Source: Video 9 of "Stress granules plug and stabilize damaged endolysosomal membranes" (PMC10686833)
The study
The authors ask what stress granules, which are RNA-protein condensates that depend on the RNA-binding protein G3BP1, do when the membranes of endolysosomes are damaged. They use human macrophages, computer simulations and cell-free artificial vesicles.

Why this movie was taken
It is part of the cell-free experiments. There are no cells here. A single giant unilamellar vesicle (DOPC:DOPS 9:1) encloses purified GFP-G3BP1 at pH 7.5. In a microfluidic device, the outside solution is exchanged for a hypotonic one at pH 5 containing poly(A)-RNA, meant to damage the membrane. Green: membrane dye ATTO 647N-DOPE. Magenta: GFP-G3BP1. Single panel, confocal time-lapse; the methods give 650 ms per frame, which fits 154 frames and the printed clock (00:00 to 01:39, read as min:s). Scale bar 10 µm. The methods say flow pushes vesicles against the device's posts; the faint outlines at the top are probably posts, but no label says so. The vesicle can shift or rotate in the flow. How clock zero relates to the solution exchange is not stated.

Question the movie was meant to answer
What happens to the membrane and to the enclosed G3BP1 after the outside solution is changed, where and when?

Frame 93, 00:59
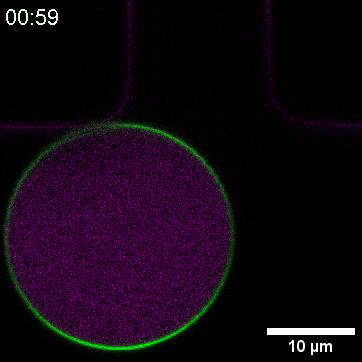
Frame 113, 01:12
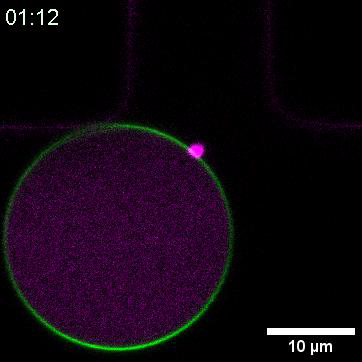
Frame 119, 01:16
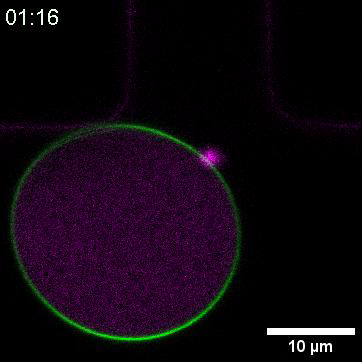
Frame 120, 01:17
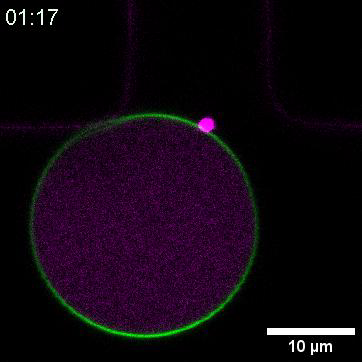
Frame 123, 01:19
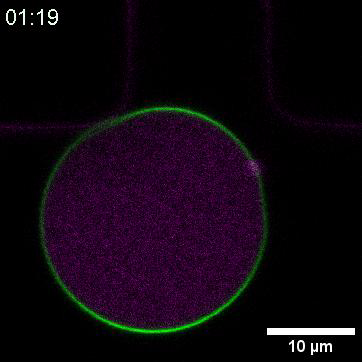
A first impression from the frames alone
The condensate first grows as a bright, nearly round bead outside the vesicle, in what should be the acidic solution. Seen: a faint spot at about 62 s becomes a bead about 1.8 µm across by 72-77 s, mostly outside the outline and touching the membrane over a small patch. Known: GFP should be strongly dimmed at pH 5, and RNA is supplied outside. Inference: for the bead to shine this brightly outside, protein must be very concentrated, the local pH must be higher than the supplied solution (lumenal buffer leaking out, or incomplete exchange), or the condensate interior must shield GFP. Assembly on the acid/RNA side is also the reverse of a plug forming on the cytosol-like side, so the patch may grow as extruded protein meets RNA and not as RNA enters.

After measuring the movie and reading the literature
Protein droplet grows on damaged vesicle's outer face
When an artificial vesicle filled with the stress-granule protein G3BP1 is damaged in acid containing RNA, a bright droplet grows mostly on the outer side of the membrane, but the paper already prints these frames, shows such droplets glowing at pH 5 and supplies the RNA only outside, so neither the side nor the glow is strange.

What cannot be tested comes first: RNA is unlabelled, pH is not measured and the reversed arrangement was not filmed. The cause of the outside growth is therefore inference.

What is seen is a bright G3BP1 body at the membrane of one vesicle from frame 95. With the same threshold on both sides, it is measurable in 20 of 31 frames, and in 20 of 20 most of its area is outside (median 0.82). The colours are misaligned by up to 0.2 µm, so the smallest beads (frames 96 to 101) can only be called on or just outside the membrane; from frame 104 to 121 the outside position is secure. Against a body that stays outside, four of five later detections project inside, all dim and perhaps out of plane, and the final bright one is a lens astride the membrane. A bright spot at frame 73 means that frame 97 is not clearly the first growth.

The second G3BP1 vesicle agrees in part: its main ball lies about 1 µm outside by a sphere fit, but smaller specks lie inside. The glycinin vesicle, triggered by acid and not RNA, has its late plug inside, though its first burst is mixed.

The interpretation is partly right. Protein starts inside and RNA is supplied outside, so condensation on the outer face is the ordinary expectation if protein leaks more readily than RNA enters. The brightness puzzle is weak. The paper shows these condensates fluorescing at pH 5, and HEPES hardly buffers there: a simple sum gives about pH 6.6 with 10 per cent lumen fluid. Late exchange is also possible, since the post outlines dim after about 83 s, but the lumen dims with them, so an imaging change fits too. Condensates that keep their own pH are known but untested here.

The source paper is the nearest known work and prints the observation: Fig. 2b i to iii match frames 103, 121 and 154 by eye. In the passages read it does not comment on the side, and says that placement of the solutions does not matter. The simulation figures and the correction do not change this.

I score it low: real, already printed and expected from the design. What remains is a hint, from two G3BP1 vesicles and one glycinin vesicle with counter-evidence in each protein, that the side of a plug may depend on which partner crosses the pore.

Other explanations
1. Lumen body only projected outward: about 5%. Against: sharp, saturated beads reach up to 1.9 µm past a steady ring, 20 of 20 frames on one side, Video 10 in 3D. For: plane height unknown; later dim frames project inside. 
2. A plug spanning the membrane from the start, with its larger part outside: about 25%, and compatible with the pixels for frames 96-101, given the colour offset. 
3. Outside not fully exchanged at 61-77 s: about 35% as a contributor. For: clock zero unstated; post outline peak changes little from 59 to 83 s (17.5 to 15.7) and then falls to 8.3 by 95-99 s with unchanged width and membrane brightness, so not defocus. Against: the lumen falls in parallel (55 to 20), so bleaching or a 488-channel change also fits; RNA would already have to be present. 
4. Condensate interior holds a higher pH or shields GFP: about 20%. Condensates can keep their own pH, but PGL3/poly(A) ones sit near pH 6 in a more neutral medium (PMC12872462). 
5. External debris or droplet that stuck: about 10%. Against: growth in place from frame 95. 
6. Acid alone without RNA: about 10%. The no-RNA case shown bursts (Fig. 2f).

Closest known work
PMC10686833 (opened; source, nearest): same vesicle and frames in Fig. 2b, bright condensates at pH 5 in Extended Data Fig. 3a. What is left as new is only the side count and the note that G3BP1 and glycinin plugs differ in side. 
PMC12872462 (opened): condensates, including PGL3 with poly(A)-RNA, hold a pH different from their surroundings; no pore, and no G3BP1 passage returned. 
PMC10170197 (abstract only): acidic pH destabilises the G3BP1 NTF2 domain; no vesicles. 
PMC11187966 (abstract only): condensates wetting and engulfed by giant vesicles; no pore-driven formation. 
PMC8188222 (abstract only): charged vesicles can keep long-lived submicroscopic pores; no condensates. 
PMC4197780 (abstract only): hypotonic swell-burst cycles leak solute through transient pores; no condensates.

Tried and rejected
Growth curve from every frame: rejected, the body leaves focus (signal falls about tenfold or more in frames 109, 110, 118). Partition ratio: rejected, saturated pixels. Lumen loss as a protein budget: rejected, the posts fade in parallel. Horizontal post lines: window missed them, vertical wall only used. First automatic glycinin values for frames 37-39, 61 and 63 caught the scale bar or label; discarded, and 37-38 remeasured (frame 39 had no pixels above threshold). Frame 2 haze outside between the posts (mean 19.7 against 0.6 and 1.9 in neighbouring frames): fluorescent material can be seen outside, but its source and the pH then are unknown. Pixel-level match of Fig. 2b to frames was not run; the match is by eye. Axial colour shift in Video 10 was not testable.

